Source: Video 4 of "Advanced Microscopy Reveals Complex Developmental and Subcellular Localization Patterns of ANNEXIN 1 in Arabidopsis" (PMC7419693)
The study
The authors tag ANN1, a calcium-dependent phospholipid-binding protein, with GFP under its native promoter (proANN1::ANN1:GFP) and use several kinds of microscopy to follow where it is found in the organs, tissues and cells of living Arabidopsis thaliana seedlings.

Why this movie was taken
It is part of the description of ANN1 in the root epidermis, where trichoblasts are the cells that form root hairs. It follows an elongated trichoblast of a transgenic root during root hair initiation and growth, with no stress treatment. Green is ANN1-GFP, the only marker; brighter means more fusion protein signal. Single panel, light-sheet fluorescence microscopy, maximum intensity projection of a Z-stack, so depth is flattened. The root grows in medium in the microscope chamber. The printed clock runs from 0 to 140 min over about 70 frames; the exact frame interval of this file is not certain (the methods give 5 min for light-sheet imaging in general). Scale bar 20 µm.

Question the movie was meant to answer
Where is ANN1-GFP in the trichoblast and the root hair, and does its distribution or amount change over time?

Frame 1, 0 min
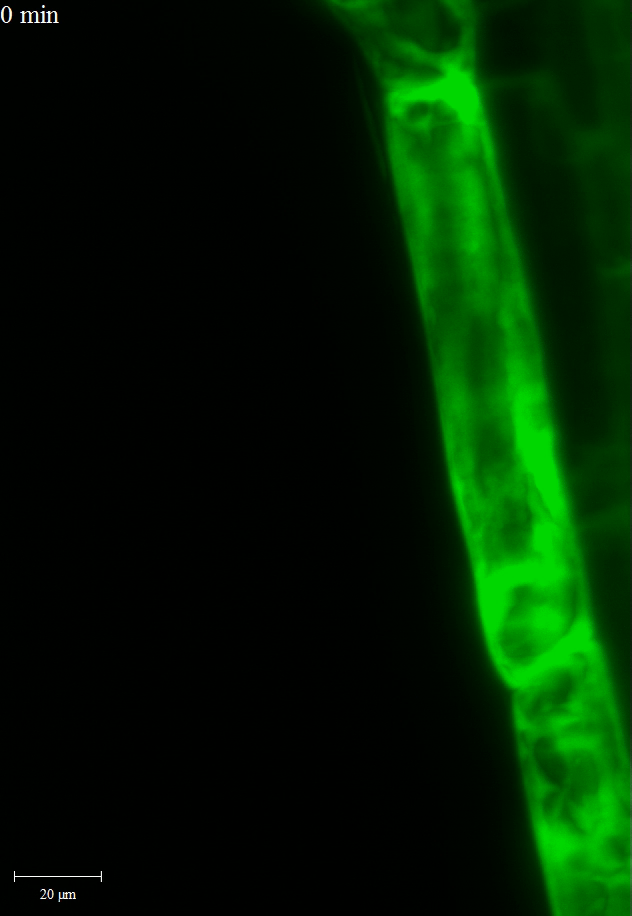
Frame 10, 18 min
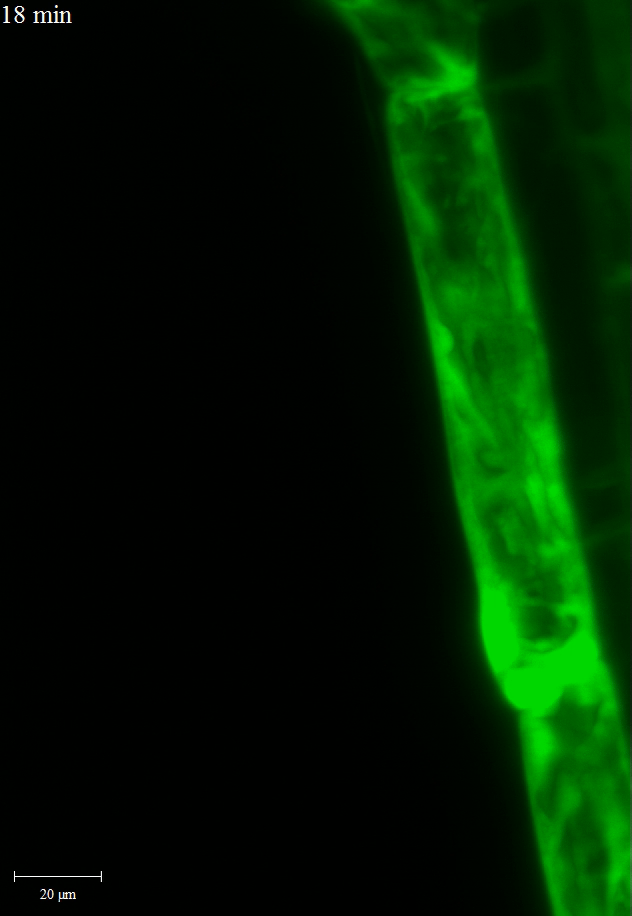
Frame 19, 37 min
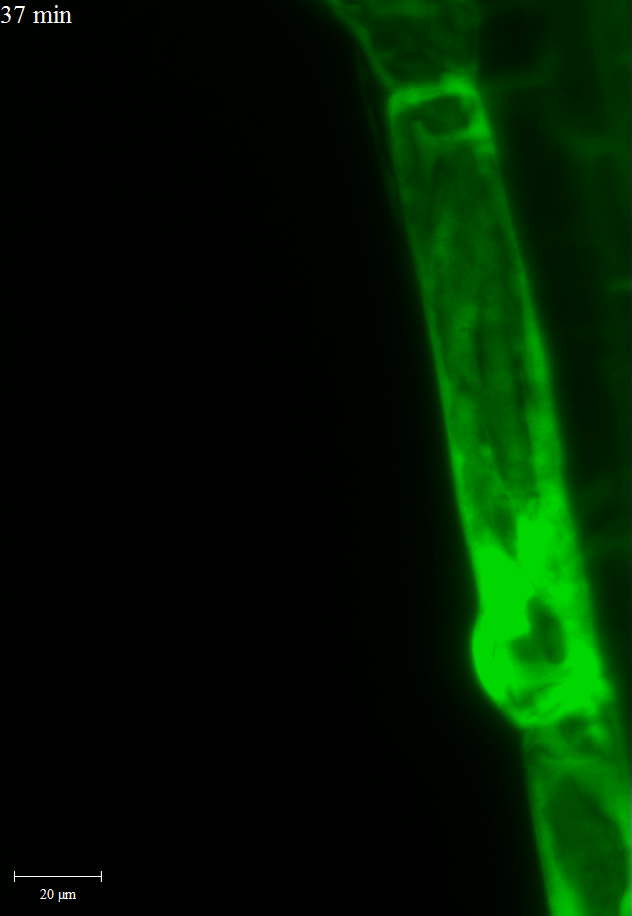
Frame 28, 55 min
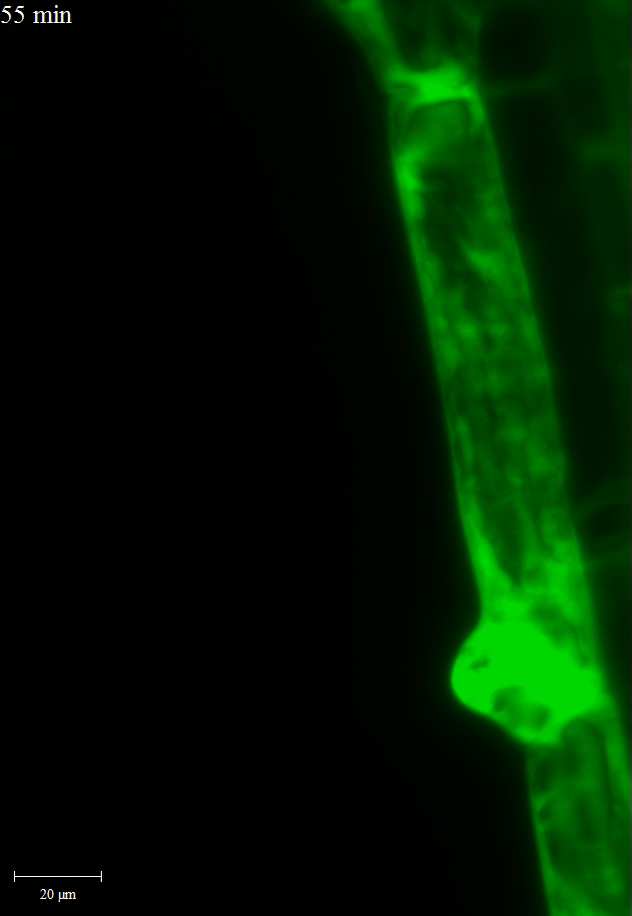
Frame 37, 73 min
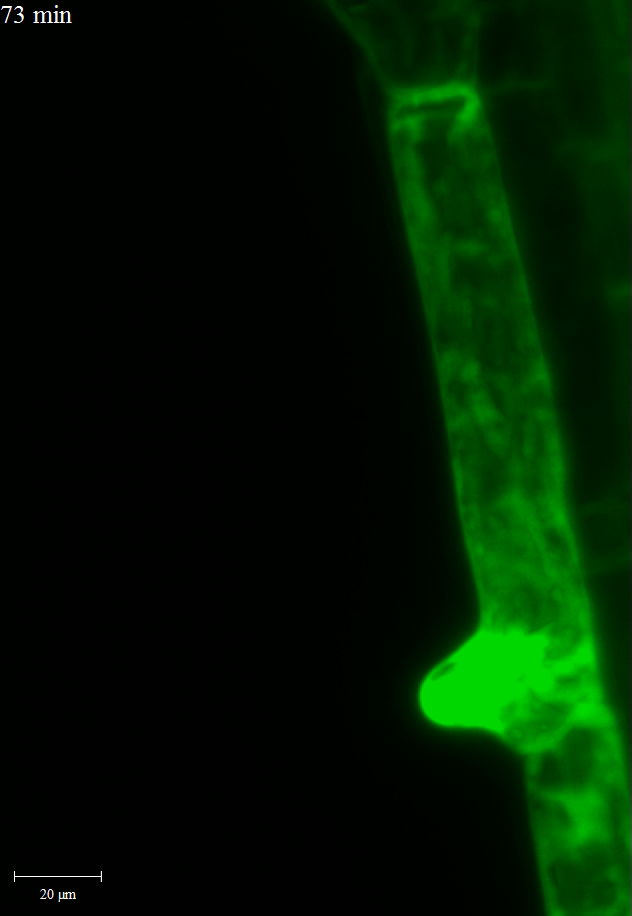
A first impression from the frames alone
The trichoblast keeps elongating while its hair bulges, and stops at about the time tip growth accelerates. Frames: the lower end wall moves about 14 µm from the nearly fixed upper end by 73 min, slows, and stops near 80 min. Cross walls in the neighbouring file shift in proportion, so this is tissue elongation. Over the same period the outer wall passes from bow to bulge to blunt hair, and the apex speeds up from about 0.75 to about 1 µm/min after 81 min. Knowledge: hair emergence is usually described as following the end of elongation. Inference: one cell ran diffuse axial growth and local outgrowth together, and resources or wall-loosening activity may shift from one to the other. The matching times could also be coincidence in one cell.

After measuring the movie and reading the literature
Root cell still lengthens while its hair bulges
In the one cell followed here, a root epidermal cell gains about 13% in length while its hair bulges out, with most of the late gain at the hair-bearing end; an overlap of bulging and lengthening is already in print, and no link between the end of stretching and the speeding-up of the hair was shown.

Cause could not be tested: there is no material marker, hairless control or treatment, and the movie holds one cell. What is seen is a timing.

With its upper end wall almost fixed, the cell lengthens from 134 to 152 µm, 13.5%, while its outer wall passes from bow to bulge to hair. This is growth, not drift, because distances between walls change.

Three details do not hold as first written. Elongation fades throughout rather than running and stopping: 0.33 µm/min at 8 min, 0.19 at 64, 0.10 at 80, about zero after 90, with 95% of the gain only by 101 min. A two-line fit does break at 76 min. Hair speed climbs without a single step, 0.47 µm/min at 64 min, 0.83 at 80, 1.18 at 120, though it nearly doubles between 72 and 88 min. And stretch is not proportional: two of two neighbour walls gain 9-10%, but the stretch next to the hair gains about 28%.

A rerun test sharpened this. After 41 min the bulge's upper outline stays put while the end wall recedes, so the hair base widens by about 8 µm, close to all the end-wall travel in that time, while the neighbour wall gains about 3 µm. Widening of the outer face alone is unlikely, since the root-side end of the end wall travels as far, 19-21 µm. A steep tip-side growth gradient and growth of the hair base both remain possible, and an outline is not a material point.

Is growth handed from cell body to hair? The 76 min break beside the speed doubling fits, in one cell. Against it, the hairless neighbouring row slows too and earlier (58-64 min). In Video 3, hair and non-hair rows slow smoothly, and 5 of 5 usable hairs, on four wall pairs in one root, stood 5 µm out with 6-16% of local elongation still to come. The strain rates there are noisy, and one of the five read only 2%/h. One hair stayed slow long after its tissue had nearly stopped, though projection limits that comparison. I favour overlap of two age-dependent processes, without excluding coupling.

The passages and figures read in the source paper report ANN1-GFP relocation, not cell length or hair rate. Continued elongation after the first bulge is in print for three ecotypes (PMC5824961). What remains is a live single-cell view and, in one cell, late growth concentrated at the hair-bearing end. Interest is low.

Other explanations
1. Hair-base growth supplies much of the late lengthening. FOR: after 41 min the bulge outline widens along the axis by about 8 µm, nearly the whole 8.7 µm end-wall travel, while w2 gains about 3 µm. AGAINST: the outline is not a material point; the root-side end of the end wall moves just as far (19-21 µm), so it is not swelling of the outer face alone; about half the total gain precedes 41 min. Important contributor: about 45%. Sole cause: under 5%. Compatible with the main explanation.
2. Resources or wall loosening shift from cell body to tip. FOR: 76 min break beside the speed doubling at 72-88 min, in 1 cell. AGAINST: hairless neighbours slow too and earlier (58-64 min); slowing starts at frame 1; in Video 3 hair L1 spacing is near final by about 80 min, yet projected speed stays about 0.5 µm/min or less for two hours (projection could hide speed). Not tested causally. About 10%.
3. Root drift. Rejected: distances between walls change while the upper wall stays. Under 2%.
4. Tilt or projection. Would not readily give 28% and 10% side by side. Under 3%.

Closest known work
PMC5824961 (opened), nearest: in Col-0, Ler and Ws cells continue to elongate after the first hair bulge; full length is reached 4-5 cortical cells above it; cites earlier reports that hair initiation marks the end of rapid elongation. Same: bulge before final length. Differs: static cortical cell lengths, no live trichoblast, no hair speed. Left as new: a live single-cell time course, and late gain concentrated at the hair-bearing end in 1 cell.
PMC4688357 (opened): review placing local wall re-loosening after walls have adapted to prevent expansion.
PMC2396171 (opened): reducing root elongation with arabinose does not restore hairs in rhd6-1.
PMC10671601, PMC11085590 (search results only): elongation-zone kinematics.

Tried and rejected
Early end-wall tracking jumped to cytoplasm; replaced by outline crossings at several settings. Leftmost-pixel tip tracking failed before about 50 min; replaced by excursion normal to the axis. Some Video 3 wall tracks hopped lines early, so R3/R4 strain before about 75 min is not used; R2 dropped for a negative baseline. R3 and R4 share one wall pair, so five hairs rest on four pairs. Late plateaus of right-hand hairs not trusted. The first base-width script crashed; rerun in a check, with no bulge limit before about 33 min. I first rated base widening a smaller contributor; a check raised it.

